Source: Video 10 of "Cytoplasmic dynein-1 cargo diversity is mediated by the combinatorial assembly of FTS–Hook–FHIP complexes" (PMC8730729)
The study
Dynein is the motor that carries many cargos toward microtubule minus ends. Hook proteins (Hook1, Hook2 and Hook3 in humans) are adaptors that bind dynein and form complexes with FTS and FHIP proteins. The authors use proteomics, biochemistry, single-molecule assays and live imaging to ask how these adaptors relate to particular cargos.

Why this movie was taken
It is one of a set in which each Hook protein is imaged with Rab1A, a small GTPase that works in ER-to-Golgi trafficking. Human U2OS cells were transiently transfected with EGFP-Rab1A and HaloTag-Hook3, the latter labelled with the dye JF646. Left panel: Rab1A (grey). Middle: Hook3 (grey). Right: merge, Rab1A green and Hook3 magenta, so overlap appears white. Live spinning-disk confocal, a single optical plane, the two channels taken by triggered acquisition, about every 0.5 s for about 30 s (printed clock 0.00 to 29.68 s). Scale bar 5 µm. Some file frames are repeats.

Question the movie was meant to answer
Where are Rab1A and Hook3 in the cell, how do their signals move, and to what extent, if any, do they coincide?

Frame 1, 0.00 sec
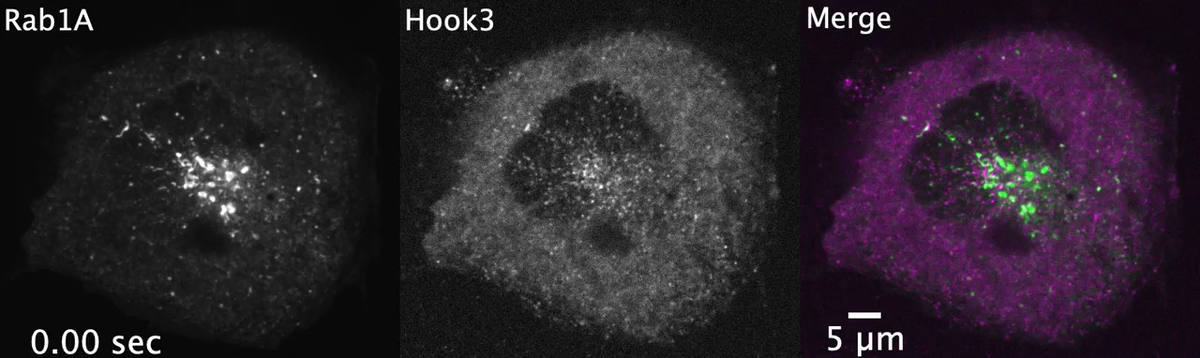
Rab1A and Hook3 both concentrate beside the nucleus of this U2OS cell, where the microtubule-organising centre probably lies, but so far they mostly mark different structures. Rab1A cycles between the cytosol and membranes, and in its GTP-bound form it recruits tethers that help ER-derived carriers reach and fuse with the Golgi. Here it fills a cluster of bright, chunky elements, probably Golgi and nearby intermediate compartment, with small puncta, likely carriers, scattered out to the periphery.

Hook3 links dynein and dynactin to cargo, and with FTS and a FHIP protein it could be directed to particular membranes. Dynein would carry such cargo inward along microtubules, while kinesins can pull it back out. Most Hook3 in this cell is a diffuse cytosolic pool, excluded from the nucleus, consistent with much of it being unbound; the rest forms fine puncta, densest within and around the Rab1A cluster and extending across the nuclear shadow, probably just above or below the nucleus.

The brightest Rab1A elements show little matching Hook3, although one elongated structure at the nuclear edge carries both. In so crowded a region, chance overlap is likely, so the test is whether the two signals travel together. One frame cannot show that, and both proteins are expressed from transfected plasmids.

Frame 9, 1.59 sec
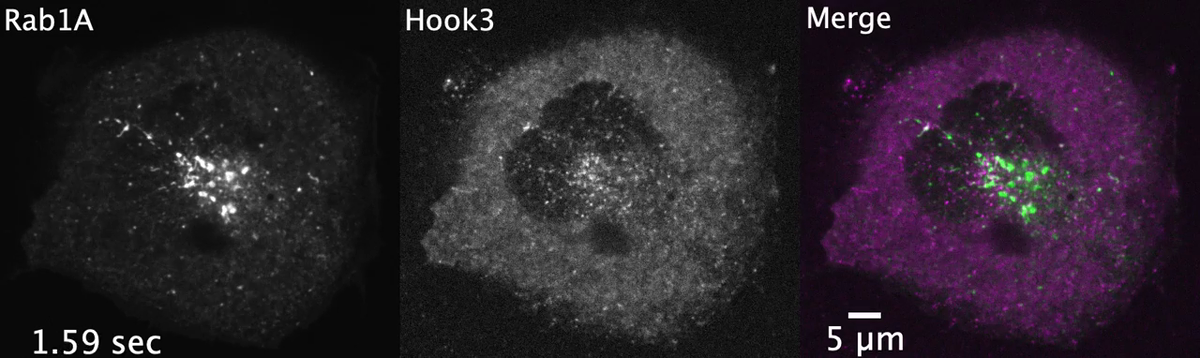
Rab1A membrane is already travelling in this first second and a half, while the bulky perinuclear elements hardly move. A Rab1A carrier lying outside the nucleus runs about 2.5 µm to the nuclear-edge structure by 1.59 s, roughly 1.5 µm/s, a pace that suits a microtubule motor. That is toward the cluster, so dynein could be pulling if minus ends lie there, yet Hook3 does not clearly accompany it. On the cluster's opposite side, a short Rab1A element lengthens into a curved tubule by 1.06 s; gliding into the focal plane would look similar. A beaded Rab1A line between the nuclear edge and the cluster has been there from the start and changes little, with a gap still separating it from the nuclear-edge structure.

Hook3 puncta rearrange faster. Those over the nuclear shadow change position between exposures, and at 0.53 s many look streaked or lined up toward the cluster, as expected if they run on converging microtubules. Few can be matched from one frame to the next.

The nuclear-edge structure keeps both proteins throughout. That makes fleeting chance overlap less likely there, but it has barely moved, so co-transport remains untested. Along the Rab1A line, Hook3 is only patchy.

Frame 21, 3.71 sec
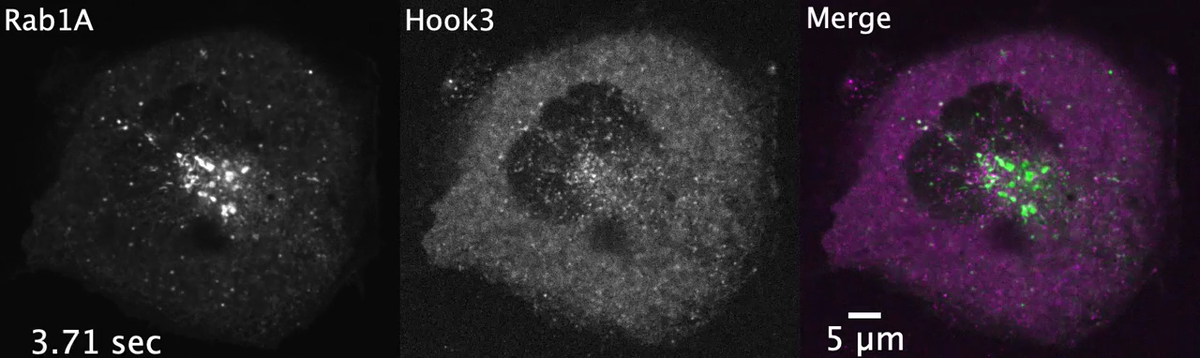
The Rab1A carrier that was approaching reaches the nuclear-edge structure at about 2.1 s, and the two remodel together. Short Rab1A arms stick out at 2.12 and 2.65 s, and by 3.18 s they have resolved into two compact puncta side by side. Docking or partial fusion followed by separation could do this; so could fission of the older, elongated structure. From 3.18 s both puncta carry Hook3, so Hook3 marks more than one Rab1A membrane here. That makes this the best candidate for shared membrane, although neither punctum makes a clear run. The beaded Rab1A line toward the cluster loses its faintest inner beads but is otherwise little changed.

Hook3 puncta keep rearranging. At 2.65 s one forms a short streak over the nucleus, pointing toward the cluster, and it is weaker afterwards. That fits Hook3 lying along a microtubule, direction unresolved. Hook3's densest focus stays on the nuclear side of the bulky Rab1A elements, which barely move. It may mark where minus ends converge, near the centrosome, more than Rab1A membrane itself.

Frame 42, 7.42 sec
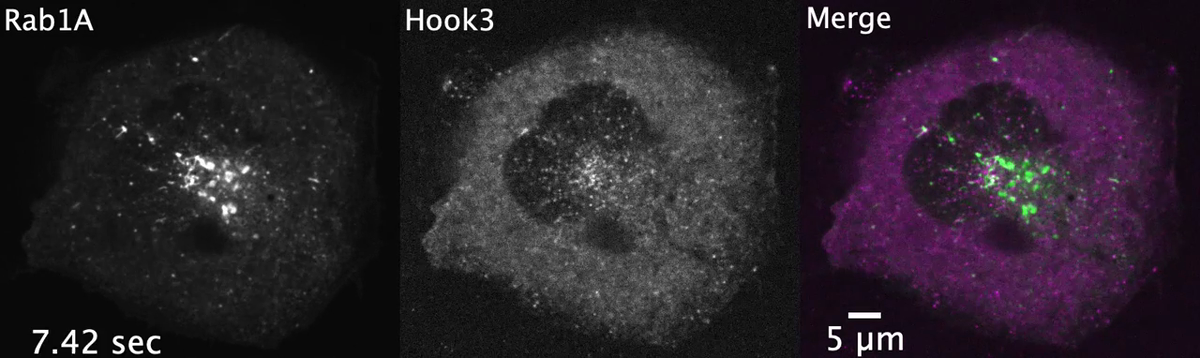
Hook3 and Rab1A make their first clear joint run. From 4.77 to 5.83 s a short streak carrying both proteins travels along the lower nuclear border, away from the cluster, covering about 3 µm in one second; it then stalls and both signals stay there to 7.42 s. Their centres keep within about half a micrometre, which makes chance overlap unlikely. If minus ends lie near the cluster, this run is plus-end directed, so Hook3 rides without its dynein winning. In other work Hook3 also binds and activates the plus-end kinesin KIF1C [PMC6584639], which could pull here.

Near the upper cell margin, a thin Rab1A tubule appears at 4.24 s, lengthens by some 3 µm toward the cell edge in a second, then slides on until its inner end has moved about 4 µm by 7.42 s. A Hook3 streak lies on part of it from 4.24 to 5.83 s, so this tubule too probably carries some Hook3. A bright Rab1A punctum near its starting point holds Hook3 from 6.89 s.

At the nuclear edge, the two Rab1A puncta both keep Hook3 until about 6.4 s. By 6.89 s both signals form a V or short rod, as if the two carriers had joined or been stretched. The bulky Rab1A elements stay put with little Hook3.

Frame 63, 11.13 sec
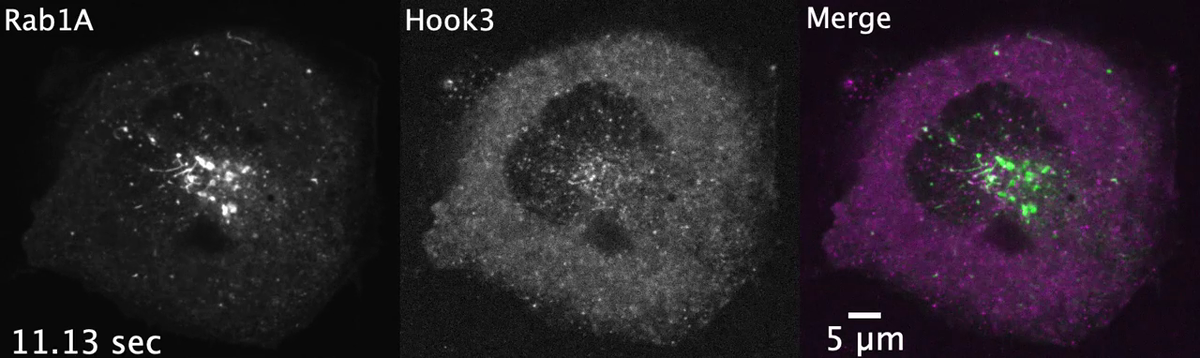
Rab1A membrane is now pulled into several long, thin tubules fanning from the nuclear side of the central cluster across the nucleus. Only short streaks lay there until about 10.6 s, and the tubules are distinct by 11.13 s, so they extended, or came into focus, within about half a second. Their convergence suggests motors drawing membrane along microtubules that meet near the centrosome, though which end is being pulled is unclear. The longest one spans from the cluster to a Rab1A punctum over the nucleus that already carried Hook3 at 10.07 s.

Hook3 stays at that outer end and along the outer part of the tubule at 11.13 s, while the inner part has none above background. A short, slightly curved Hook3 line in the dense focus lies almost a micrometre to one side of the next Rab1A tubule, so at this point it need not be on Rab1A membrane. The bulky Rab1A elements still hold little Hook3.

The nuclear-edge rod shortens to a spot by about 9 s, and both proteins remain on it through 11.13 s, so their association there is persistent. At the upper cell margin another Rab1A tubule lengthens along the edge from about 9 s; Hook3 on it is faint, but the bright Rab1A punctum beside it keeps a Hook3 spot throughout.

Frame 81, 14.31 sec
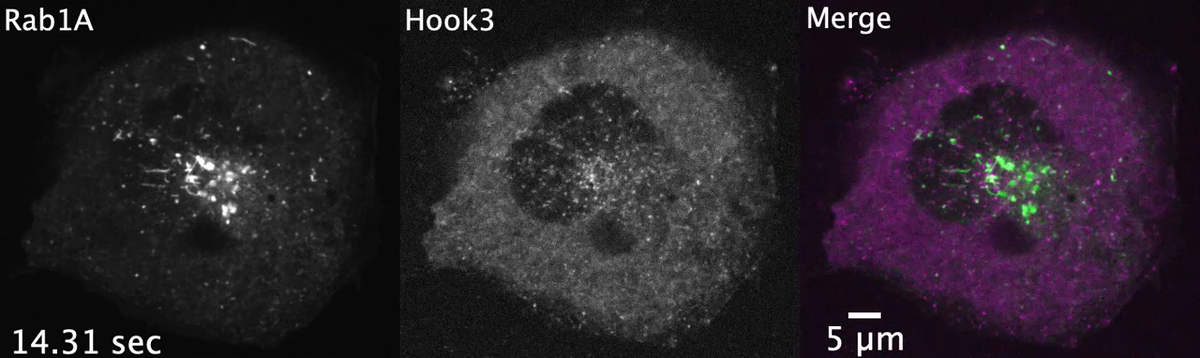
Rab1A tubules over the nucleus are coming away from the central cluster. The longest one keeps its outer end in place until about 13.8 s, while its inner end loses contact with the cluster between 13.25 and 13.78 s; only at 14.31 s does the outer end begin to advance. A second tubule folds into a hairpin at 13.25 s, and by 14.31 s a straight segment has run outward about 2.6 µm in one second. That pace suits a microtubule motor, probably a kinesin if minus ends lie near the cluster. Fission under tension would explain the release, though inner ends could also have left the optical plane.

Hook3 marks the outer end of that second tubule at 12.19 and 12.72 s, just before it folds, but no Hook3 line accompanies the segment outward. Most of the fan carries Hook3 little above its surroundings, so these tubules probably hold few adaptors.

At the nuclear edge, Rab1A opens into a V-shaped tubule with Hook3 spots on it until about 13 s; Hook3 is weak there at 13.78 s and visible again at 14.31 s. At the upper margin, a short Hook3 segment lies on the Rab1A tubule at 11.66 and 12.19 s. On the cluster's other side, a bright Hook3 punctum that lacks Rab1A sits nearly still, while a Rab1A element near it carries its own Hook3 spot. The bulky Rab1A elements remain nearly stationary.

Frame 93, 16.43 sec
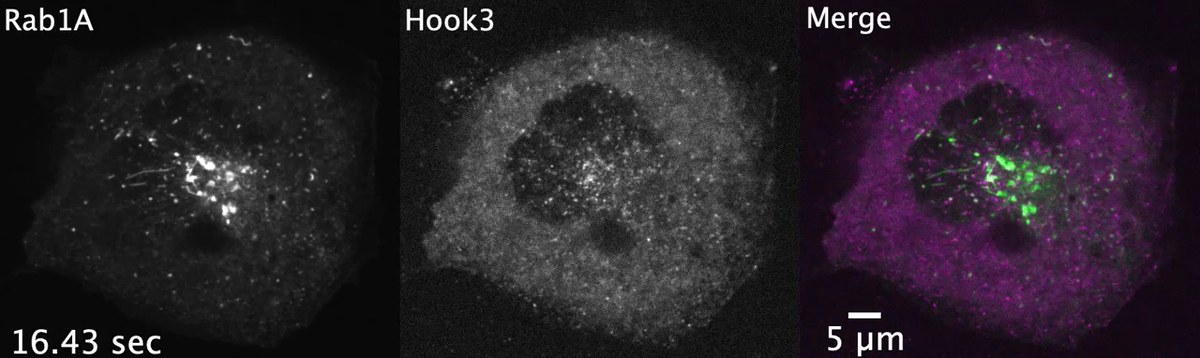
One Rab1A tubule over the nucleus is stretching outward. Its outer end advances about 3 µm between 14.31 and 16.43 s, roughly 1.5 µm/s, while its bright inner end stays where it was, so it lengthens from about 4.4 to 7.4 µm and bends slightly. A plus-end motor such as kinesin could draw it out, if minus ends lie near the cluster. A faint thread runs from the inner end back toward the cluster at 15.9 s, so this tubule may still be tethered, and fission looks less certain for it. The segment beside it moves outward about 1.5 µm more, keeps its length and stops by 15.4 s, as a separate piece would.

Hook3 forms no continuous line along either. It keeps rearranging as separate puncta around a stable dense focus, so these tubules probably stretch without an adaptor coat along their length, although a few molecules could still be bound.

At the nuclear edge, both proteins mark a small structure through 16.43 s, so Hook3's weakening near 13.8 s was not lasting loss. No joint run is clear there yet. At the upper margin, a Rab1A tubule bends into a wavy shape, perhaps as tension slackens, and at 16.43 s Hook3 traces part of the same wave. That shared shape favours Hook3 on this membrane over separate cargo nearby.

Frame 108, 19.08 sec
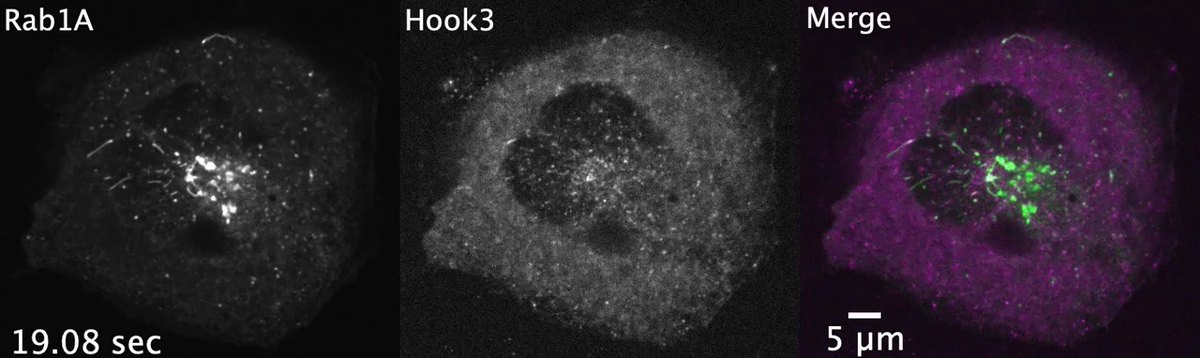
Hook3 and Rab1A make another joint run, longer than the one at the lower nuclear border. At the nuclear edge, both draw out from small spots into a line by about 17 s, then shift away from the central cluster together. The Rab1A line lengthens from about 2 to 5 µm, its leading tip advancing near 2 µm/s, while the Hook3 signal moves some 2 µm between 16.96 and 19.08 s, about 1 µm/s. Chance overlap is unlikely. Hook3 is clearest on the trailing, nuclear-side half, although its cytosolic pool could hide a weaker signal farther out.

If minus ends lie near the cluster, this run is plus-end directed, again with Hook3 aboard. A Hook3-bound kinesin could pull it, or Hook3-dynein could be resisting at the trailing end while another kinesin leads.

Over the nucleus, the long Rab1A tubule also moves outward, about 1.5 µm/s, without a matching Hook3 line. By 18.55 s it has broken into pieces, so fission is plausible, though loss of focus could explain it. The upper-margin Rab1A tubule glides along the cell edge and lengthens, with little Hook3 up to about 18 s. At 19.08 s a Rab1A punctum that carries Hook3 meets its end, so Hook3 is concentrated at one end of that tubule.

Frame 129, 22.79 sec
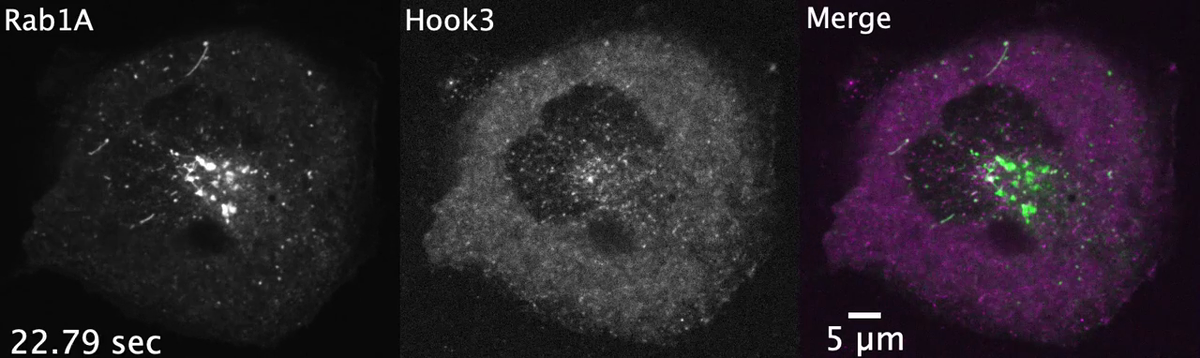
The joint run at the nuclear edge stalls and then partly reverses. The line carrying Rab1A and Hook3 extends outward until about 20.1 s, then its outer end slips back some 2 µm while its inner end hardly moves, so it shortens from about 5.6 to 4 µm by 22.79 s. Opposing motors on one carrier could do this, as could elastic recoil after the leading motor lets go. Hook3 spreads along much of the line as faint beads through about 22.3 s, then remains as a bright spot at the inner end, where Rab1A also thickens. Hook3 is therefore retained at the end nearest the cluster, where a minus-end motor would be expected to hold.

A second candidate appears at the lower nuclear border: a Rab1A tubule visible from about 21.2 s, with a short Hook3 streak at the same place by 22.79 s. One such exposure cannot show co-transport.

At the upper margin, the Rab1A tubule swings off the cell edge and its tip reaches about 4 µm inward. Hook3 sits on the punctum at its outer end and as a row of beads or a short streak along it, clearest at 21.2 s. Inward motion with Hook3 aboard would suit Hook3-dynein if local microtubules point outward, although other motors cannot be excluded.

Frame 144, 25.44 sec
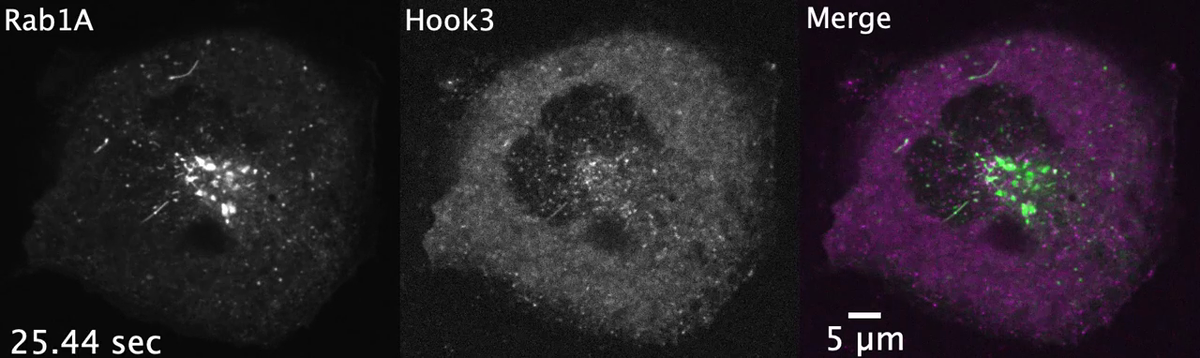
Hook3 and Rab1A share a second long tubule. At the lower nuclear border, a Hook3 streak accompanies the Rab1A tubule through successive exposures, and by 25.44 s both form one straight line, with Rab1A about 5.5 µm long. Matching position, angle and length make chance overlap unlikely, upgrading this from the candidate seen at 22.79 s. The tubule lengthens steadily at its cluster-facing end, about 3 µm in 2.65 s, while its far end stays put. If minus ends lie near the cluster, Hook3-dynein could be pulling that end inward at about 1 µm/s, though a tilt into the focal plane would look similar.

At the nuclear edge, Hook3 stays on the thickened inner end of the Rab1A tubule, alternating between spot and short rod, while the tubule shortens slightly with little net travel. This steady hold fits an attachment point more than a moving cargo.

The upper-margin Rab1A tubule bends and shifts inward with a row of Hook3 beads along it at 23.3 to 24.9 s, and the Rab1A punctum left at the cell edge keeps Hook3. The bulky Rab1A elements remain nearly stationary with little Hook3, so Hook3 probably favours mobile tubules and small carriers.

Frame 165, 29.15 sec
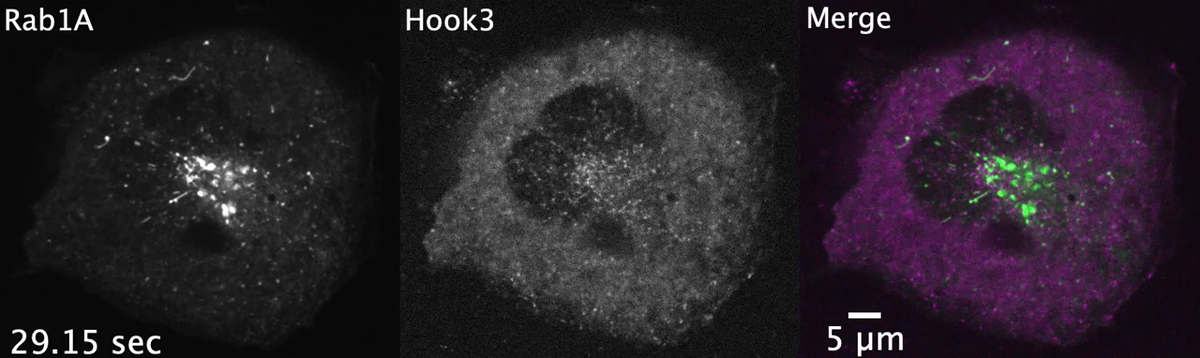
Hook3 and Rab1A now move inward together, as expected if dynein is pulling. At the lower nuclear border, the shared line breaks into an inner and an outer piece by 26.5 s. The inner Rab1A piece moves about 2.5 µm toward the cluster between 25.44 and 27.56 s, then stops, and Hook3's brightest streak lies on it at 27.56 and 28.09 s. This weakens the earlier tilt explanation, although the break makes exact identity uncertain. At about 1 µm/s, the run suits Hook3-dynein if minus ends lie near the cluster. The outer piece stays behind and shrinks, with some Hook3 until about 28.6 s; it was probably left by fission, or its connection is out of focus.

At 29.15 s a faint Hook3 streak still lies along the inner Rab1A tubule, weaker than before.

At the nuclear edge, Rab1A is mostly a bright spot with a short tail, and Hook3 stays on the spot with varying strength. The upper-margin tubule becomes wavy and its Hook3 is fainter, only intermittently above the cytosolic background, while the Rab1A punctum at the cell edge keeps a clear Hook3 spot. The bulky Rab1A elements still hold little Hook3.

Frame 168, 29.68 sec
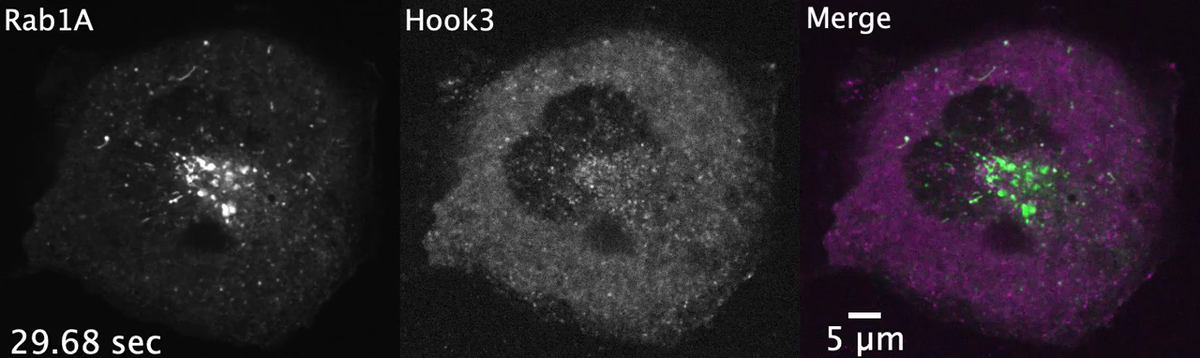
Hook3 changes from short lines to separate puncta within this last half second, while the Rab1A tubule near the lower nuclear border stays almost in place. By 29.68 s a few Hook3 spots remain near the tubule's outer end, so Hook3 may be unbinding or redistributing. Other Hook3 streaks around the dense focus vanish in the same exposure, however, so a slight focus change could contribute. The inward run does not visibly resume.

The upper-margin Rab1A tubule smooths from a wave into a shallow arc, perhaps as tension returns, with only weak Hook3 along it. The nuclear-edge structure keeps both proteins, and it and the bulky Rab1A elements barely move.

Overall, this cell supports Hook3 riding on many mobile Rab1A tubules, outward as well as inward, while the tubules over the nucleus and the bulky Rab1A elements carry much less. Dynein could power the inward runs, but neither motors nor microtubule polarity were seen, and overexpression may alter how often the proteins meet.

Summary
Rab1A recruits effectors to ER–Golgi membranes, and Hook3 can couple dynein–dynactin to cargo. Here Rab1A fills nearly stationary perinuclear elements, scattered puncta and mobile tubules. Hook3 is mostly cytosolic, with fine puncta densest on the nuclear side of the Rab1A cluster.

Both proteins mark a nuclear-edge structure from 0 s. A Rab1A carrier runs into it by about 2 s, and two puncta carrying both proteins lie there from 3 to 6 s. At 4.8–5.8 s a shared streak runs outward along the lower nuclear border at about 3 µm/s, while Hook3 also marks a Rab1A tubule sliding toward the upper margin. Rab1A tubules fan over the nucleus near 11 s, come away from the cluster by 14 s and stretch outward at 14–18 s with little Hook3. From about 17 to 20 s the nuclear-edge line carries both proteins outward, then partly retreats, with Hook3 kept at its inner end. At 19–25 s the upper-margin tubule swings inward carrying Hook3 beads. A shared tubule at the lower nuclear border lengthens steadily toward the cluster at 23–25 s, and its inner piece shifts inward by 27.6 s, as Hook3–dynein could drive if minus ends lie near the cluster.

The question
The movie answers much of it for this cell. Bulky Rab1A elements carry little Hook3 for their brightness, so bleed-through is unlikely to explain overlap elsewhere. Rab1A tubules move by micrometres at about 1–3 µm/s, whereas most Hook3 puncta rearrange too fast to track. On tubules outside the nuclear fan, Hook3 exceeds nearby background in about 90% of sightings, where 5% is expected by chance; over the nucleus it does so in about 31%. The same measure in the companion movies gives about 4% for Hook1 and 97% for Hook2, whose enrichment is also stronger. So Hook3 coincides with Rab1A tubules, more weakly than Hook2, and it moves with several of them. These are repeated sightings of a few tubules in one overexpressing cell per condition. Hook3 also coincides with Rab5B endosomes in its companion movie, so Rab1A membrane need not be its main cargo. Neither dynein dependence nor Hook3's usual cargo is shown.

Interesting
1. Hook3 accompanies Rab1A membrane outward as well as inward, and stays at the cluster-facing end of the nuclear-edge tubule as it stalls. It may join carriers with opposing motors; other work shows Hook3 binding and activating the kinesin KIF1C [PMC6584639]. Joint movement is well supported; polarity is inferred. Label microtubule plus ends and the centrosome, then deplete KIF1C or acutely inhibit dynein.

2. Hook3's dense focus persists beside the Rab1A elements. It could mark pericentriolar material or satellites, endosomes gathered at minus ends, or the pericentrosomal Rab1 compartment described in other cells [PMC6182704]. The focus is clear, its identity a guess. Image endogenous Hook3 with centrosome, PCM1 and endosome markers, with and without nocodazole.

3. Hook3 is clear on tubules near the nuclear edge, lower border and upper margin, yet sparse on those over the nucleus. Different carriers may use different adaptors, or crowded puncta may hide Hook3 there. In cells Hook2 is reported to prefer FHIP2A and Hook3 FHIP1B, although purified proteins form all the combinations [PMC11996680], so overexpressed Hook3 might borrow Hook2's partner. Confidence is low. Compare endogenously tagged Hook2 and Hook3 on the same Rab1A tubules, then deplete each FHIP.

